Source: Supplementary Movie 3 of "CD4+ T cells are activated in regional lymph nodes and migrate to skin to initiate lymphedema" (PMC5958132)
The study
The authors injure the lymphatic system of adult female mice surgically, either in the tail or by removing the popliteal lymph node with its surrounding fat pad and lymphatic vessels (PLND), and test what CD4+ T cells do in the tissue response and in lymphatic function. They compare wild-type mice, mice lacking CD4, and CD4-lacking mice given naive CD4+ T cells.

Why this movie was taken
It is the wild-type (C57BL/6J) recording in a set of hindlimb movies made after PLND; the text gives analysis at 4 weeks after surgery. Indocyanine green (ICG), a near-infrared dye taken up into lymphatics, was injected into the skin of the first webspace of the dorsal hindfoot. The mouse moved freely for 30 min and was then anaesthetised and imaged. Single greyscale panel; brighter means more ICG signal. 226 frames, 512 by 512 pixels; no clock, scale bar or labels in the frames shown, and frame interval not stated. The authors measured ICG intensity over time in a region over the dominant collecting vessel.

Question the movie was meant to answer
Do the collecting lymphatic vessels of the hindlimb pump after this surgery in a wild-type mouse, and how often?

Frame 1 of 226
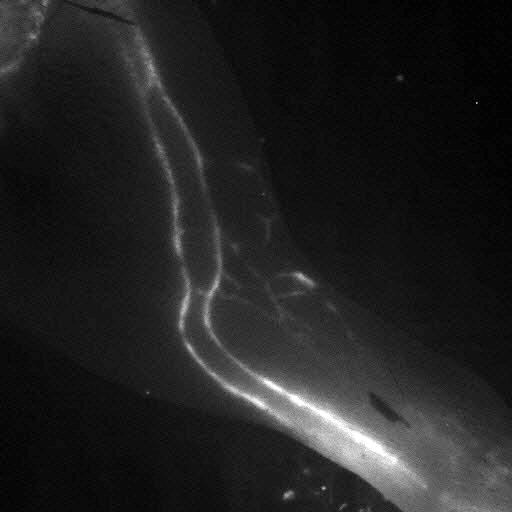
Two collecting lymphatics are carrying ICG out of the hindfoot and up the limb, so at least part of the drainage route is open after PLND. Lymph normally enters blind-ended capillaries in the skin, where ICG binds protein and is carried along with it, then passes into collectors. These are chains of lymphangions, short segments between one-way valves. Stretch and pacemaker activity trigger calcium entry in the lymphatic muscle, and each contraction ejects lymph toward the body. Removing the popliteal node and its vessels interrupts this path. In other work, CD4+ T cells then promote fibrosis and inflammation, and nitric oxide from inflammatory cells blunts contraction. This wild-type mouse has those T cells, so the movie tests how well its collectors still pump.

Here both collectors are filled as continuous, roughly parallel tracks that approach each other proximally, and the one on the inner side of the bend is brightest distally. Uneven signal along them may reflect lymphangions holding different volumes, though vessel depth could do the same. Faint branching vessels beside the bend are probably dermal lymphatics or collateral routes. The distal haze is dye in skin near the injection, possibly with leakage or dermal backflow. One frame shows filling; pumping would appear as repeated rises and falls in ICG.

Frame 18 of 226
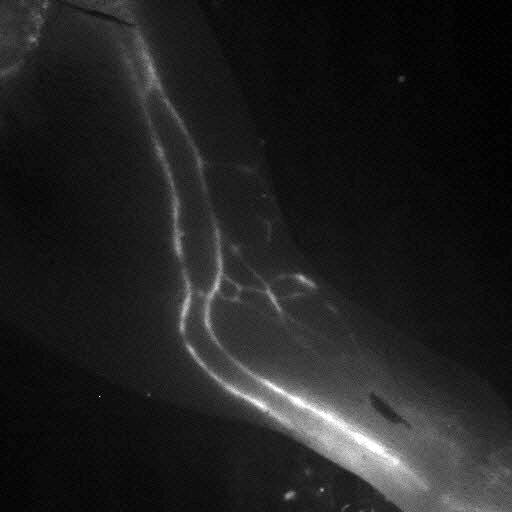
The side network is beating, and each beat sends a slug of dye-poor lymph up the inner collector toward the body. The oblique branch fades for about one frame near frames 5, 9 and 15. At the last two, the inner collector also dims by about a quarter to a third where the small loop joins it. The dim stretch then travels proximally and nears the place where the collectors converge four or five frames later. The collector below the loop and the outer collector stay steady, so this is not focus or lighting. Most simply, a brief contraction ejects dilute lymph from the network into the dye-rich stream; a contraction of the collector itself at the loop could add to it.

Right after the third beat the branch fills strongly with ICG within about three frames, so a dye-rich front has probably just arrived from distal skin. The loop and its cross-link are now easy to trace, which makes the network a working tributary, whether it formed after PLND or before. The short bright segment at its edge has been full since the start and does not beat with the branch.

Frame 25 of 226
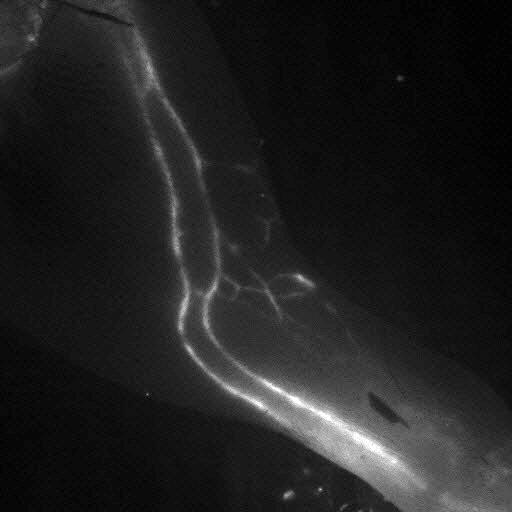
The side network rests full for several frames and then beats at the end of the interval, which is what the emptying is. The oblique branch, now rich in ICG, holds its signal until the last frame, then loses about a third of it in one frame. In that same frame the inner collector dims by nearly 40% at and just above the small loop. This matches the beats before it, so a new slug of dye-poor lymph is probably entering the collector there. Before the beat, the proximal inner collector gained signal, because the dim slug from the previous beat had passed and dye-rich lymph followed it toward the body.

The short bright segment at the network's edge stays filled while its neighbours empty, so it does not share this contraction and probably has its own valve or slow outflow. The limb drifts slightly, but far too gradually to produce a one-frame loss in two connected vessels. The outer collector and the inner collector below the loop do not beat visibly.

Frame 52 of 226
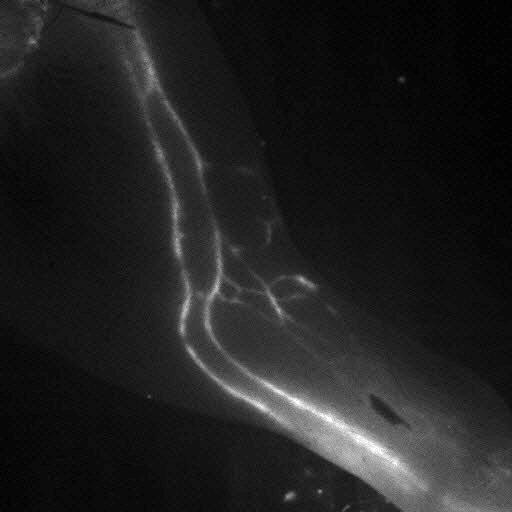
The oblique branch completes its beat, contracts again near frames 34 and 40-41, and then rests full, while each beat launches another dim slug up the inner collector. The beat that ended the last interval recovers over about three frames. The next one removes nearly half of the branch's signal in a single frame, and the third is shallower. In every case the inner collector dims at the loop together with the branch, and the dye-poor slug then moves proximally, taking five to seven frames to near the collectors' convergence. Lymph is therefore flowing toward the body in this vessel, and the side network is pumping into it.

The thin thread linking the branch's distal end to the loop brightens as the branch empties at these beats, so part of the ejected lymph probably leaves by that route. Two feeders are also gaining dye: the thin vessel running toward the foot and a small forked tributary farther up the limb. The outer collector shows no beat; its proximal half gains ICG early in the interval and then levels off.

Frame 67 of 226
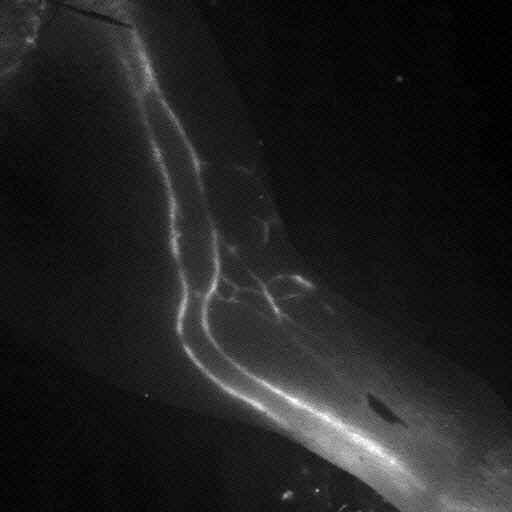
The side network has slowed down: it rests through most of this interval and beats only once, at frames 63-64. The oblique branch dims briefly and its proximal extension nearly disappears, then both refill within a frame. The inner collector dims by about a quarter at the loop at the same moment, so the branch still ejects lymph into it. The gap since the previous beat is about 23 frames, against 4 to 10 frames between the earlier ones.

The new slug also travels more slowly. Three frames after the beat it has not yet reached the proximal side branch, whereas earlier slugs had passed it by then. Flow along the inner collector has therefore probably fallen, either because fewer beats are driving it or because less lymph arrives from the foot. The short edge segment and the outer collector keep their ICG and do not beat. The limb sways slowly, which can sharpen or blur the finest vessels, but it does not coincide with the beat.

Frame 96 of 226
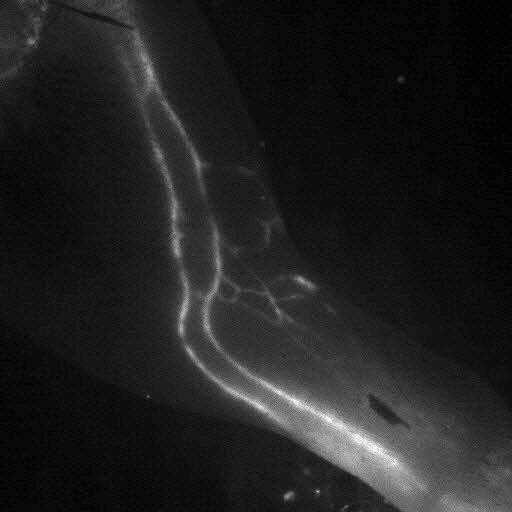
The side network beats again, three times, at frames 79, 86 and 96. Each time the oblique branch loses between a fifth and a third of its ICG in one frame and refills in the next. The inner collector dims with it by roughly a quarter at the first two beats, and begins to dim at the loop at the last. As the branch empties at the end, the second thread, from its distal end to the loop, brightens sharply. That opposite change supports lymph leaving the branch through this link toward the inner collector, and movement of the limb would not easily produce it.

The dim slugs still move proximally, but the one launched at frame 79 needs about 14 frames to near the collectors' convergence, roughly three times as long as the first ones. Contraction waves in mouse lymphatics conduct at 8-10 mm/s [PMC7600536] and would not be expected to slow like this, so these are probably parcels of dilute lymph carried by a weakening stream. The short edge segment stays full, and neither the outer collector nor the inner one below the loop beats visibly.

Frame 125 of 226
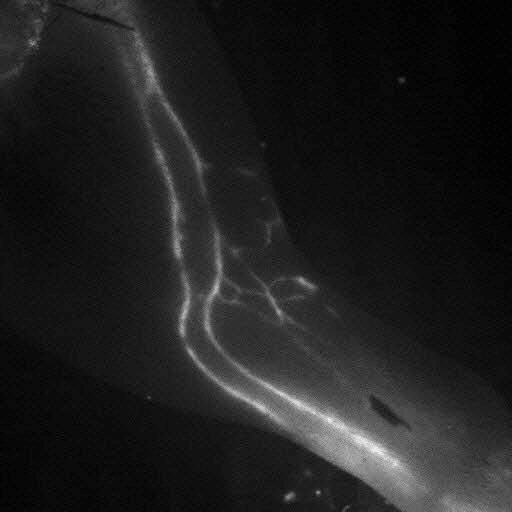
The oblique branch beats three more times, near frames 98, 108 and 113-114, and then falls quiet with its ICG restored. The first of these follows the previous beat by only two frames, so the pair act almost as one, and their dim slugs merge in the inner collector. At frames 108 and 113 the thread from the branch's distal end to the loop lights up just as the branch empties, then fades. Its fading is therefore the end of an ejection. Together with the slug that then climbs the inner collector, this makes the direction fairly clear: branch, links, collector, body.

The stream is still slowing. The slug from the paired beats takes about 18 frames to near the collectors' convergence, and the one from frame 114 is only around the proximal side branch by the end. The thin vessels running from the branch toward the foot have gained dye, which supports a supply from distal skin. The short edge segment stays filled, and the outer collector shows no beat.

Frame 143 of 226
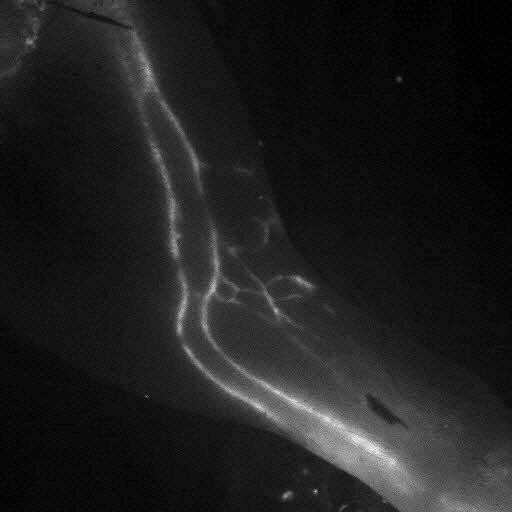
The side network is in a pause: the oblique branch holds its ICG with no beat at all, while its connections beside the inner collector slowly fill. The limb of the small loop and the cross-link nearest the collector gain about a third in signal. They may be filling from the branch, or from the dye-rich collector they join; the movie does not separate these.

Flow in the inner collector has not stopped. The dim slug launched by the last beat is still creeping proximally past the proximal side branch, and by the end it nears the place where the collectors converge, some 28 frames after it set out. The first slugs covered that stretch in four or five frames, so lymph is moving perhaps six times more slowly. Because this slug keeps moving without beats from the network, a pressure gradient from the foot or contractions too small to see must be carrying it. The inner collector's dim stretch below the proximal side branch stays where it is, as expected for depth or a narrower segment. The outer collector stays filled and shows no beat.

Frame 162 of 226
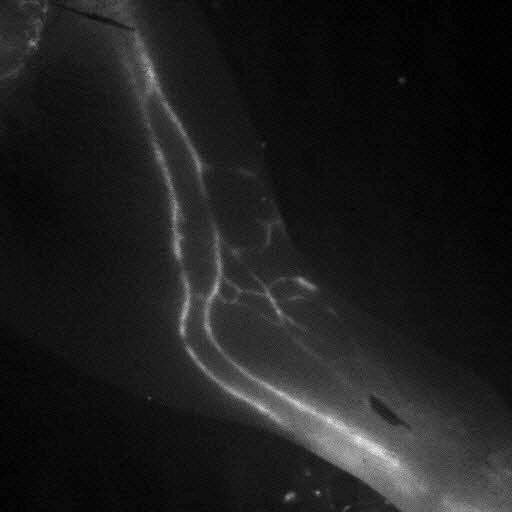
The oblique branch ends its pause and beats three times, near frames 146, 152 and 156-157, at a fairly regular five or six frames apart. Each beat is shallow, taking about a fifth of the branch's ICG, and the branch refills within a frame or two. These are contractions by the same test as before, because the short edge segment and the outer collector do not dim with them.

Their effect on the inner collector has changed. The collector dims only about 10% at the loop, and instead of clearing between beats it stays slightly dim for a short distance above it. The dye-poor lymph seems to linger there and move on very slowly, so each beat probably ejects little, into a stream that hardly carries it away. The part of the cross-link next to the collector loses some of the ICG it had gathered during the pause, which fits the renewed pumping washing it out. Dye-filled routes up the limb remain open throughout.

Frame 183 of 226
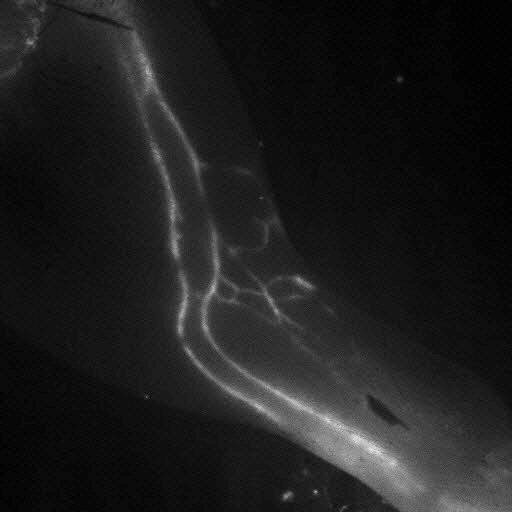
The oblique branch gives its three strongest late beats, at frames 164, 169 and 172, and then stops. It loses a third to a half of its ICG each time and recovers in the next frame or two, so it can still contract hard. Even so, the inner collector gains little from it. The stretch just above the loop becomes slightly dimmer as dye-poor lymph accumulates, and brightens again only after the last beat, when dye-rich lymph from the foot replaces it. The faint dim stretch then moves up to the level of the proximal side branch by the end. Brisk beats with weak propulsion could mean small ejected volumes, leak back between beats, or higher resistance downstream; the movie does not say which.

Once the branch is quiet, the cross-link nearest the collector refills. A curved tributary just above the network can be traced further, having gained dye slowly for a long time. The short edge segment varies slightly with the limb's slow sway, so its thinning is not emptying. The outer collector does not beat.

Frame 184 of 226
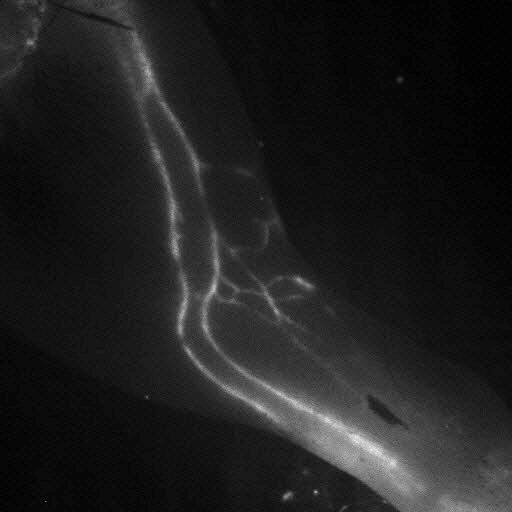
The lymphatics do not visibly change state over this single frame. The oblique branch keeps its ICG, as it has since its last beat about a dozen frames ago, and the side network keeps its links to the inner collector. The whole limb brightens by one to three percent at once, which points to the illumination or the camera and not to lymph filling every vessel together.

Neither collector shows a new dim segment. The faint dye-poor stretch left by the last beats is still in the inner collector around and above the proximal side branch, but one frame is too short to see it move. The short edge segment still holds ICG.

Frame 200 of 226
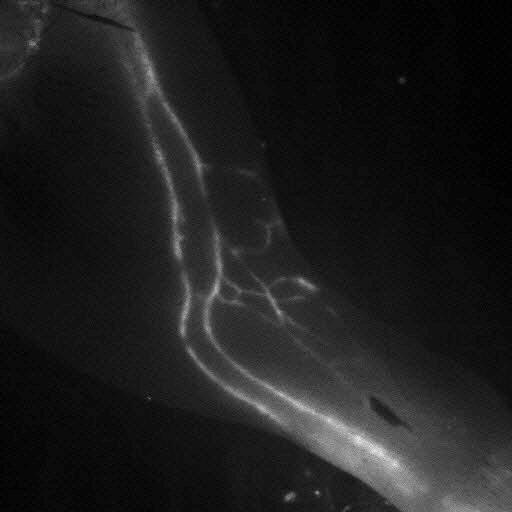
The side network stays silent over this interval: the oblique branch keeps its ICG throughout, as do the arch, the short edge segment, the loop and the cross-link. The branch last beat at frame 172, so its pumping comes in bouts separated by long rests. Slight softening of the finest vessels comes with the limb's slow sway and is not evidence of emptying.

Lymph is still moving slowly in the inner collector. The faint dye-poor stretch left by the last beats, about 10% dimmer than its surroundings, shifts proximally from above the proximal side branch to near the place where the collectors converge. With no beat from the network to push it, it is probably carried by pressure from the foot or by contractions too small to see. In the outer collector, a narrow dim break at the bend stays in the same place. A travelling parcel or contraction would move, so this is more likely a valve site, a kink or a deeper stretch of vessel. No new beat can be counted.

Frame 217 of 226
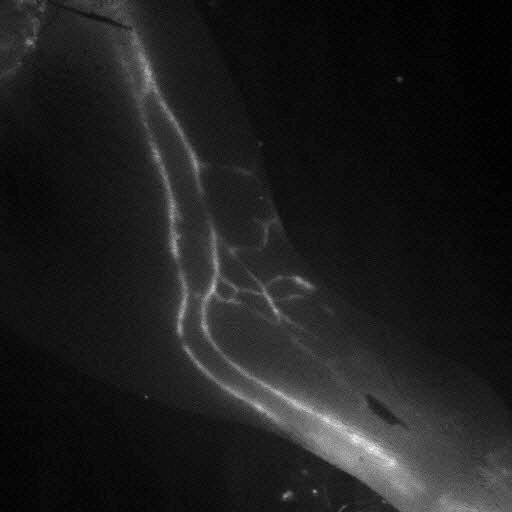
The side network remains filled and silent, with no beat from the oblique branch, and its last beat is now some 45 frames in the past. That is longer than any rest between its earlier beats, so the pacemaker drive to this branch has probably weakened, or filling no longer stretches it enough to trigger a contraction.

The curved tributary above the network keeps gaining ICG and now forms a traceable path to the upper end of the branch's proximal extension, beside the inner collector. It has brightened gradually over most of the movie, so dye is slowly spreading into this vessel, and the limb's sway alone would not give a steady rise. The proximal extension itself looks most continuous in the last frame, but it has not gained signal over the interval, so that look is not filling. The loop and cross-link stay open and the short edge segment still holds ICG.

Both collectors keep their filling pattern, including the fixed dim break in the outer one. No new dye-poor slug enters the inner collector, which fits the silent network.

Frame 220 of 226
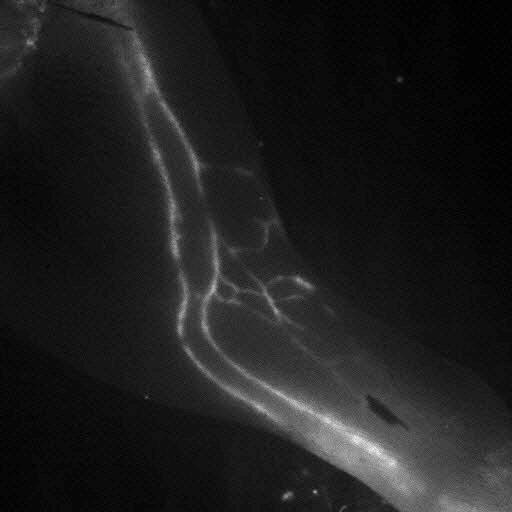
The lymphatics hold the same state over these few frames: both collectors stay filled, the side network stays open, and the oblique branch does not beat. Its ICG stays level, whereas its earlier beats took away between a sixth and a half of it in a single frame. Any contraction of that kind would have shown here.

The small loop, the thin vessel toward the foot and the branch's proximal extension vary slightly in sharpness from one frame to the next, but not together with any loss from the branch, so they do not show lymph being passed on. The short edge segment still holds ICG, and the outer collector's dim break stays in place, as expected for a fixed feature. The network is probably still resting, filled but not contracting.

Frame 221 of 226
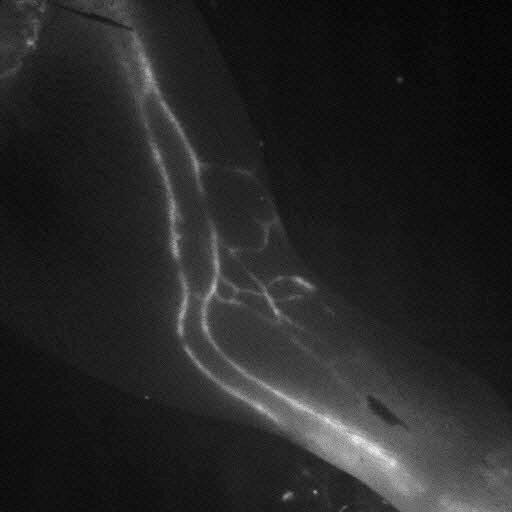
The lymphatics do not visibly change state over this single frame: both collectors stay filled with ICG, the oblique branch does not beat, and no dye-poor slug enters the inner collector. The loop, cross-link and short edge segment keep their dye.

The whole field lifts in brightness at once, including the empty area beside the limb, so fine vessels stand out less. That is a lighting or camera change; the vessels keep the same signal above their surroundings, so nothing has emptied. The outer collector's dim break stays at the bend, still behaving as a fixed feature. Whether lymph is moving through the filled side route cannot be judged from so short a step.

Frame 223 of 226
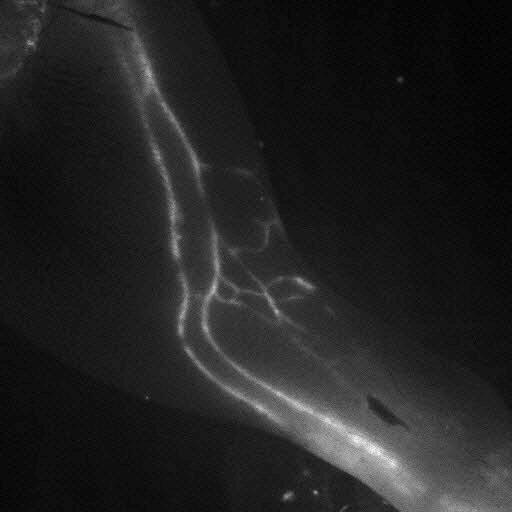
The lymphatics stay in the same state: both collectors remain filled from the foot to where they converge, and the oblique branch, small loop and short edge segment keep their ICG without a beat. The brightness added to the whole field is fading away again, so fine vessels regain contrast without any change in their lymph.

A faint bridge spans the two collectors just above the bend, level with the small loop. It has been there since the first frame, was slightly brighter during the early beats, and has kept nearly the same strength for most of the movie, so it is a stable structure. If it is a true vessel, lymph could pass between the collectors there and partly even out their filling, though overlap with a deeper vessel would look the same. No dye-poor slug has been seen to cross it. The network is probably still resting, and two frames are too short to say more.

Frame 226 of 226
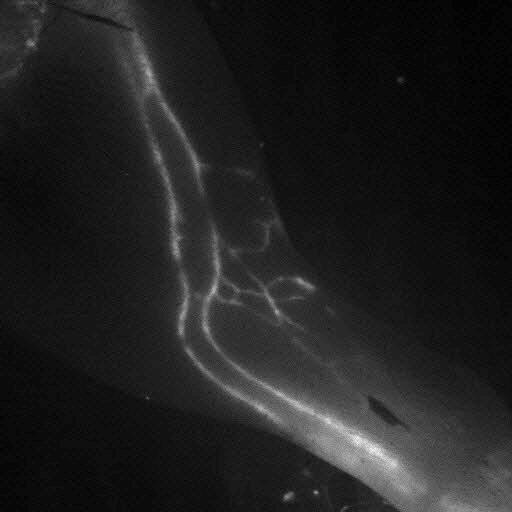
The lymphatics end the movie filled and quiet: both collectors carry ICG, the oblique branch has not beaten since frame 172, and no new dye-poor slug has entered the inner collector. The loop, bridge and short edge segment keep their dye, and the small changes in the finest vessels do not come with any emptying.

Over the whole movie, the branch gave about 19 brief beats in bouts, with long rests between them, and then more than 50 silent frames. From the ninth frame to the 114th, its beats sent dim slugs up the inner collector, which marked lymph moving toward the body. Those slugs slowed several-fold, and later beats, although still strong in the branch, moved little. Pumping is therefore present at the side network's entry but irregular and weakening, and the two collectors show no visible beat of their own away from that entry. A link to T cells cannot be judged from this mouse alone.

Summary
In a healthy limb, collecting lymphatics contract segment by segment, and one-way valves direct lymph toward the body. In this wild-type mouse after PLND, two collectors carry ICG from the foot past the bend in every frame. A side network joins the inner collector at a small loop, and it is this entry that pumps. Its oblique branch empties for one to three frames about 19 times: near frames 5, 9, 15, 25, 34, 40, 64, 79, 86, 96, 98, 108, 113, 146, 152, 156, 164, 169 and 172. At most of these the inner collector dims at the loop, by 15 to 39% between frames 9 and 114 and by about 10% later. The dim slug then moves toward the body. It nears the collectors' convergence in 4 to 5 frames at first, 11 frames after the beat at frame 64, 18 after frame 98, and 28 after frame 114. The branch rests from about frame 42 to 62 and 115 to 145, and is silent from 173 to 226. ICG falls by about 30% in the distal collectors, while the proximal inner collector gains about as much. Frame interval is not stated, so these times are frame numbers.

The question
The movie answers this in part. Yes, there is pumping after this surgery, but it is seen where the side network enters the inner collector, and it is irregular. Beats come 2 to 10 frames apart within bouts, with rests of 20 to 30 frames and no beat in the last 54. The outer collector and the inner one below the loop show no cycle of emptying and refilling, although smaller beats could be hidden in them. In the movie of one CD4-lacking mouse, the main collector itself rises and falls every few frames throughout, so this quiet is not just a limit of the method. A rate per minute needs the frame interval. An earlier study with the same dye and injection site took one image every 8 s for 30 min [PMC4726274], which 226 frames would fit. If that holds here, the branch beats about 0.6 times a minute. That is a minimum, because a short contraction can fall between frames. One mouse cannot show that T cells caused the pattern.

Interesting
First, the slugs probably are dye-poor lymph ejected by the branch and carried in the collector. I am fairly sure, because the branch and collector dim together, the thread from branch to loop brightens as the branch empties, and the slugs slow down. Contraction waves travel at 8-10 mm/s [PMC7600536] and would not be expected to slow so much. A local contraction of the collector at the loop could contribute. Faster imaging of vessel diameter at the loop would separate the two.

Second, flow in the inner collector falls about sixfold between frames 9 and 142, and slugs keep creeping during rests. I am fairly sure of the slowing, not of its cause. Loss of an early stimulus from handling, less pressure from the foot, or downstream resistance are possible. In the earlier study the first 10 minutes were left out because positioning the animal raised contraction. Repeating the recording after a longer rest, with foot pressure measured, would test this.

Third, dye spreads slowly into thin feeders toward the foot and into a curved tributary above the network. These could be collaterals that share flow after surgery; their origin is unknown. Imaging the same limb before and after PLND, then whole-mount LYVE1 and podoplanin staining, would test this.

